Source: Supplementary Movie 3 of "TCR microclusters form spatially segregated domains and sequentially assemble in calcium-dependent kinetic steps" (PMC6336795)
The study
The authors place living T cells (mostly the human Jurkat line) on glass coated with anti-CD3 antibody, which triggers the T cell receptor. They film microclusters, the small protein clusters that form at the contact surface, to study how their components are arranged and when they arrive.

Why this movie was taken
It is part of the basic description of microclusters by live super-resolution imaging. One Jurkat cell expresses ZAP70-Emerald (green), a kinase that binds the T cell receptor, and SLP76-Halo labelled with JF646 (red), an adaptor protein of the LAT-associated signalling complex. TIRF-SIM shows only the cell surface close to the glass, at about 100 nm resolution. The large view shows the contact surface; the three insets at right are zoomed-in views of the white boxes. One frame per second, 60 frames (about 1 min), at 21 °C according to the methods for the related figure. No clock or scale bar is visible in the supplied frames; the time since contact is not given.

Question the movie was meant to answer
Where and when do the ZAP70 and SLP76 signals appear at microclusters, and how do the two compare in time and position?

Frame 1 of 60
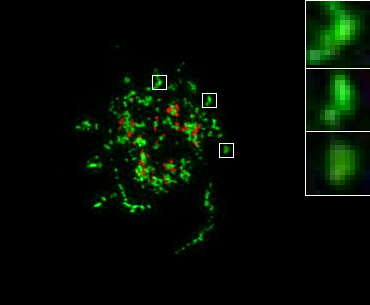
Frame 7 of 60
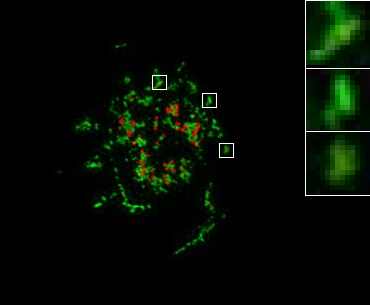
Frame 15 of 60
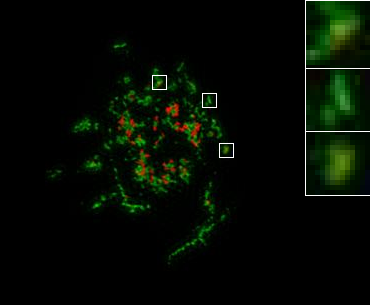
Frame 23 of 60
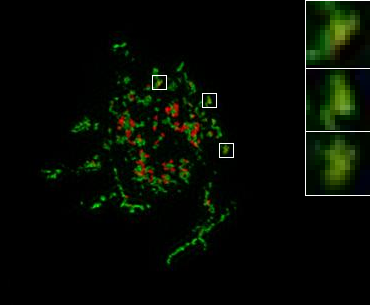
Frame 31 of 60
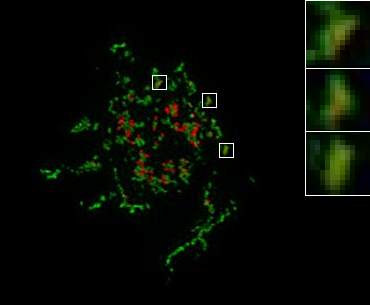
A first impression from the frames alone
SLP76 recruitment proceeds outward along one ZAP70 line, so the lag seems to grow with distance from the cell body. Seen: the proximal end and the middle stretch both carry ZAP70 at frame 1. A bead at the proximal end gains SLP76 by about frame 15. The middle stretch gains it from about frame 33 and levels off near frames 53-55. The tip and side branch remain mostly ZAP70 at frame 60. Inference: if activated receptor alone set the delay, sites with ZAP70 at frame 1 would not need to fire in this order. Supply of LAT, Gads-SLP76 or an activating signal may be limited by distance along a thin extension, or one cluster may prime the next. The plain alternative is an age gradient laid down before filming, since the contact time of each bead is unknown.

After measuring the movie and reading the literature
Outward order partly follows cluster age
Along one beaded line at the edge of one T cell, the second signalling protein tends to arrive first where the first protein arrived first, but many beads old enough to have recruited it had not, and a slowing with distance from the cell body was not shown.

The test this idea needs, delay against distance in many clusters of known age, cannot be run: of 31 edge beads born in view only 2 gained SLP76. What follows comes from one line in one cell.

As a T cell settles on an activating surface its new contacts gather ZAP70 first and SLP76 later. The first reader saw SLP76 move outward along a beaded line and suggested that distance lengthens the delay. The broad picture is there: the proximal bead gains SLP76 at about frame 7, the middle mostly at frames 35-48, and the outer 13 bins and outer side branch not by frame 60.

It is not a smooth march. Among the 15 of 31 bins that fire, onset does not follow distance (Spearman 0.21, P = 0.44), the bin nearest the body fires at frame 55, and silent gaps lie inside firing regions.

Nor did the sites start equal. ZAP70 was at plateau proximally at frame 1, at 12-43% in bins 60-80, and reached the tip only at frames 31-44. ZAP70 timing orders firing slightly better than path distance (0.87 against 0.83). One bead far from the body had a 27.3 s lag, close to the paper's ZAP70-SLP76 mean.

Age is not the whole story. Eleven of 16 bins aged 37-53 s were still silent, when a 28 s mean lag would have most of them positive. In age-matched pairs the farther bin was slower in 16 of 24 by path but 14 of 25 by straight distance, which neither shows nor excludes a distance effect. Cell-wide, 1 of 12 near and 1 of 6 far beads fired, again too few. In Movie 4 two satellite spots recruited GRB2 as promptly as the main body, but that is another adaptor at an earlier stage.

I favour an age gradient with strong bead-to-bead variation (about 65%); supply along the line (about 12%) and priming (about 8%) are unsupported but not excluded, and hidden weak SLP76 is a real alternative for the silent beads (about 15%). The cause is untested. The paper already reports the delay, its scatter (Fig. 3e) and the older-centre argument for this very movie. A delayed, often failing LAT step is published for single receptors (PMC9718779). Little is left as new: an unsecured count of silent beads in one cell.

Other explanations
1. Distance-limited supply along the line: about 12%. For: 16 of 24 age-matched pairs by path, and the silent older bins at path 68-96 lie beyond the firing ones. Against: the outlying 27.3 s bead (n = 1); 14 of 25 by straight distance; cell-wide, 1 of 12 beads within 30 px of the footprint fired and 1 of 6 beyond it (thresholds 8-12), too few to exclude an effect; movie 4 satellites (n = 2, other adaptor).
2. Neighbour-to-neighbour priming: about 8%. For: the firing region is patchy but mostly inside the silent one. Against: beads fire beyond silent gaps.
3. Detection limit, display scaling or compression hiding weak SLP76: about 15% as the main reason for the silent beads. Sign-flip false positives 0 of 18 at thresholds of 6 or more, 1 at 5, 3 at 4; false negatives could not be measured.
4. Bleaching: interior ZAP70 falls 33 to 14 while SLP76 goes 8 to 10. It reddens beads and biases ZAP70 half-rise early; it cannot create red.
5. Whole-image drift: too small. Local focus change not tested.

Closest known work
Nearest: PMC6336795 (source, opened): same proteins, same lag, same older-centre/newer-edge argument; differs in not measuring order along a line or silent clusters.
PMC9718779 (opened, passages): single pMHC:TCR events; LAT condenses after a mean 23 s delay, many events fail, maximum probability about 0.25. Same: delayed and probabilistic. Differs: primary mouse T cells on bilayers, LAT not SLP76.
PMC5964120 (opened, passages): surface LAT clusters precede vesicle delivery; no distance-dependent SLP76 lag in what I read.
PMC12936205, PMC12071625: search abstracts only.
Left as new: only a one-cell count of silent edge beads, not secured.

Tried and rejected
Raw red channel (green leak). Direct regression of lag on distance (2 of 31 peripheral born beads fired), replaced by censored concordance and age-matched pairs. Movie 2 LAT excess (too short, uneven background). Movie 4 colours do not match the legend; ZAP70 = red and GRB2 = blue is inferred from order of rise, with possible calcium-dye leak into blue. Movie 5 pair (77,80) at frame 3 and (53,84) at 43: dropped as evidence against distance, because the second spot's TCR was much dimmer at frame 1 (15 against 53). My first claims that the distance effect almost vanishes and that age explains the tip were too strong: age fits only the youngest tip bins.

